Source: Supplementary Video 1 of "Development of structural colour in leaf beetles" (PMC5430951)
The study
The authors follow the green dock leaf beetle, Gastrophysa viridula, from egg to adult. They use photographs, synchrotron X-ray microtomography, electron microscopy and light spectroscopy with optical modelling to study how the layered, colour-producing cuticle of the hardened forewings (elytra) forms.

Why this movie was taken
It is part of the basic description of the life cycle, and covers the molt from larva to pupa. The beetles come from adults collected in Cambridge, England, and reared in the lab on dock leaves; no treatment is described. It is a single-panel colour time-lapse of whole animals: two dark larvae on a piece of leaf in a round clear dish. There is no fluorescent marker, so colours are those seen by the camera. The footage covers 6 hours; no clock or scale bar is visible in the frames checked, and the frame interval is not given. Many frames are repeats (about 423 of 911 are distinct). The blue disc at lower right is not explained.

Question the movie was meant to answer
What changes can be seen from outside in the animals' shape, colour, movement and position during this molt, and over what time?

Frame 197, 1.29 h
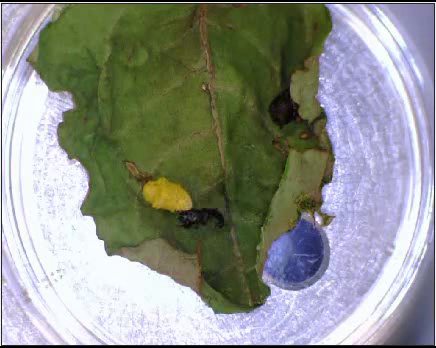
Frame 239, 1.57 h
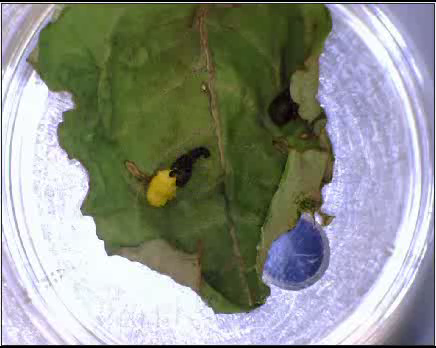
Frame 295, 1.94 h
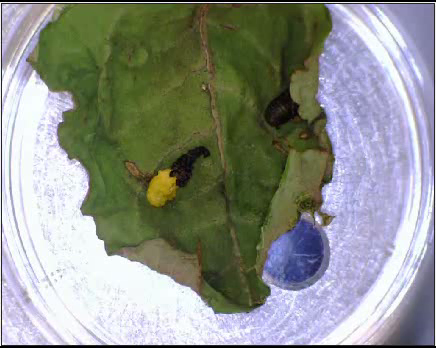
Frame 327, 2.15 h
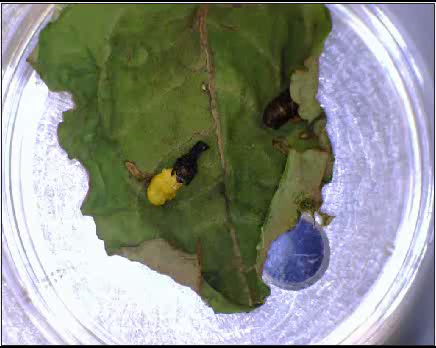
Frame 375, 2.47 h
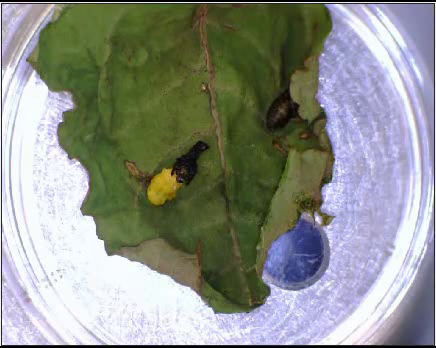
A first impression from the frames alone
The pupa bares its abdominal tip, then ends with the old skin back over its rear end and stops moving. Frames: at 1.29 h the pale tip lies free beside the skin. At 1.37-1.54 h the smooth abdomen projects away from the skin. At 1.57 h the skin sits against the rear end, where it stays. After one more turn or roll near 2.04 h, no clear movement is seen for almost four hours. The second pupa, whose skin stays bunched beside or under its tip, keeps moving until about 5.78 h. Established: some related leaf beetle pupae stay held in the last larval skin. Inference: the bouts may reposition or seat the skin, and contact at the tip may end them. If so, keeping the skin would be an active behaviour and not a failure to shed. A skin tethered by hindgut or tracheal lining and dragged passively is the simpler rival.

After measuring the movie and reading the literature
New beetle pupa turns beside its old skin
After shedding its larval skin, one dock leaf beetle pupa changed posture abruptly four times in about an hour with the old skin always beside its rear, then lay still for almost four hours; the movie does not show that the skin stopped the movement.

The tests that would show a role for the old skin, removing it, fixing it or imaging a link, cannot be run on this movie. What follows describes two animals.

A green dock leaf beetle larva splits its black skin, pushes it backwards and becomes a yellow pupa. The first reader asked whether the pupa then puts the skin back over its rear and stops moving because of it. After first yellow at 0.61 h, pupa 1 changed posture abruptly at 1.09, 1.31, 1.57 and 2.03 h, scoring 56-117 against a leaf maximum of 8.2. It then lay still to near the end: at most 0.05 px between full-refresh frames, where the same test readily caught pupa 2 moving. Early and late averages differ by 0.3 px, so tiny settling is possible. Steps occur in 2 of 2 pupae, lasting stillness in 1 of 2.

The skin story needs correcting. Most of the tip was uncovered at 1.09 h, not 1.29 h. The "free tip" frame 197 is a partly updated compressed image, although sound frames from 201 do show the abdomen projecting past the skin. The skin was adjacent in 23 of 23 sampled frames, which is not proof of attachment.

Contact does not reliably stop movement. The skin enclosed the rear before 1.09 h and four steps followed, one after the 1.57 h placement. One comparison favours the first reader: pupa 2, with skin beside its tip, made three steps at ages when pupa 1 was already still. With one animal of each kind this cannot be told from individual difference.

I favour ordinary turning with a skin caught or tethered and dragged, at about 60%. Pupa 1's skin changed place or angle at 4 of 4 steps. Against this, at 1.31 h the body turned about 67 degrees while the skin's axis hardly changed, so the skin is not carried rigidly; in pupa 2 the skin shifted little at 4.33 and 4.77 h; and pupa 2's steps shrink without becoming rarer. Incomplete shedding remains a fair rival.

The paper says only that larvae molt into yellow pupae. Fig 1C shows a pupa without a skin, and SI Video 2 cannot test the point. Tortoise beetle pupae are known to keep larval skins, and Zophobas pupae to turn by abdominal rotation. What is left as new is the timing of these steps in two pupae.

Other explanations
1. The pupa actively seats the skin and contact ends the bouts (first reader): about 8%. For: pupa 1 ended with the skin on its rear and went still within half an hour; pupa 2, with skin beside its tip, made three steps at ages when pupa 1 was still. Against: the skin was adjacent in 23 of 23 frames; it enclosed the rear before 1.09 h and four steps followed; one step followed the 1.57 h placement. One animal with one end state cannot separate cause from coincidence.
2. Incomplete attempts to shed the skin, then stopping: about 20%. For: the steps occur with the skin still adjacent; the hinge-like 1.31 h move bares the abdomen; Fig 1C shows a pupa without a skin (handling possible). Against: no pulling on the skin is resolved.
3. Reflex turning set off by touch from skin or leaf: about 10%. For: such reflexes are known in Zophobas pupae. Against: no trigger is visible, and movement stopped although contact continued.
4. Codec artefact: under 2% for the steps, which persist through full refreshes; real for frame 197 and the block-line edges.

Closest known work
Nearest for the skin: PMC10483569 (passages opened). In tortoise beetles each larval exuvia is pushed to the base of the caudal processes and stays attached, and pupae can keep the last larval skin. Same: leaf-beetle family, larval skin kept at the pupal rear. Differs: another subfamily with dedicated processes.
Nearest for the movement: PMC3637043 (passages opened). Abdominal rotation in Zophobas pupae can turn the body by 90 or 180 degrees. Differs: another family, stimulated and usually one-day-old pupae.
Also opened: PMC9848659 (Gonioctena, soil chambers), PMC5396567 (Phratora, grouped with Gastrophysa, pupates in soil) and PMC11617825 (Gastrophysa polygoni genome, no match for pupa or larva); none of the passages mentions the skin. Abstract only: PMC3735109, further Zophobas movements.
Left as new: only the timing of abrupt steps after the molt in two G. viridula pupae, with the skin beside the rear. From general knowledge, not found in these searches: some other leaf beetle and ladybird pupae stay held in the larval skin.

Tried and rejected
Raw frame differences were swamped by periodic full-image refreshes, so I used medians of four kept frames on each side. My first event threshold was wrong because a control box overlapped pupa 2; rerun with a leaf-only control. Yellow area by colour alone was distorted by coarse colour blocks, so brightness was added. Early and late medians of the still period differ by about 0.3 px for pupa 1 and 0.25 px for its skin, against 0.03 px for leaf; slow settling of that size cannot be excluded, nor told from compression. The mask-gap test was not run on pupa 2 or on a known separated pair, so it does not prove attachment. Automatic tracking of pupa 2's skin merges with leaf shadow, so I judged its shifts by eye. No tether was resolved.

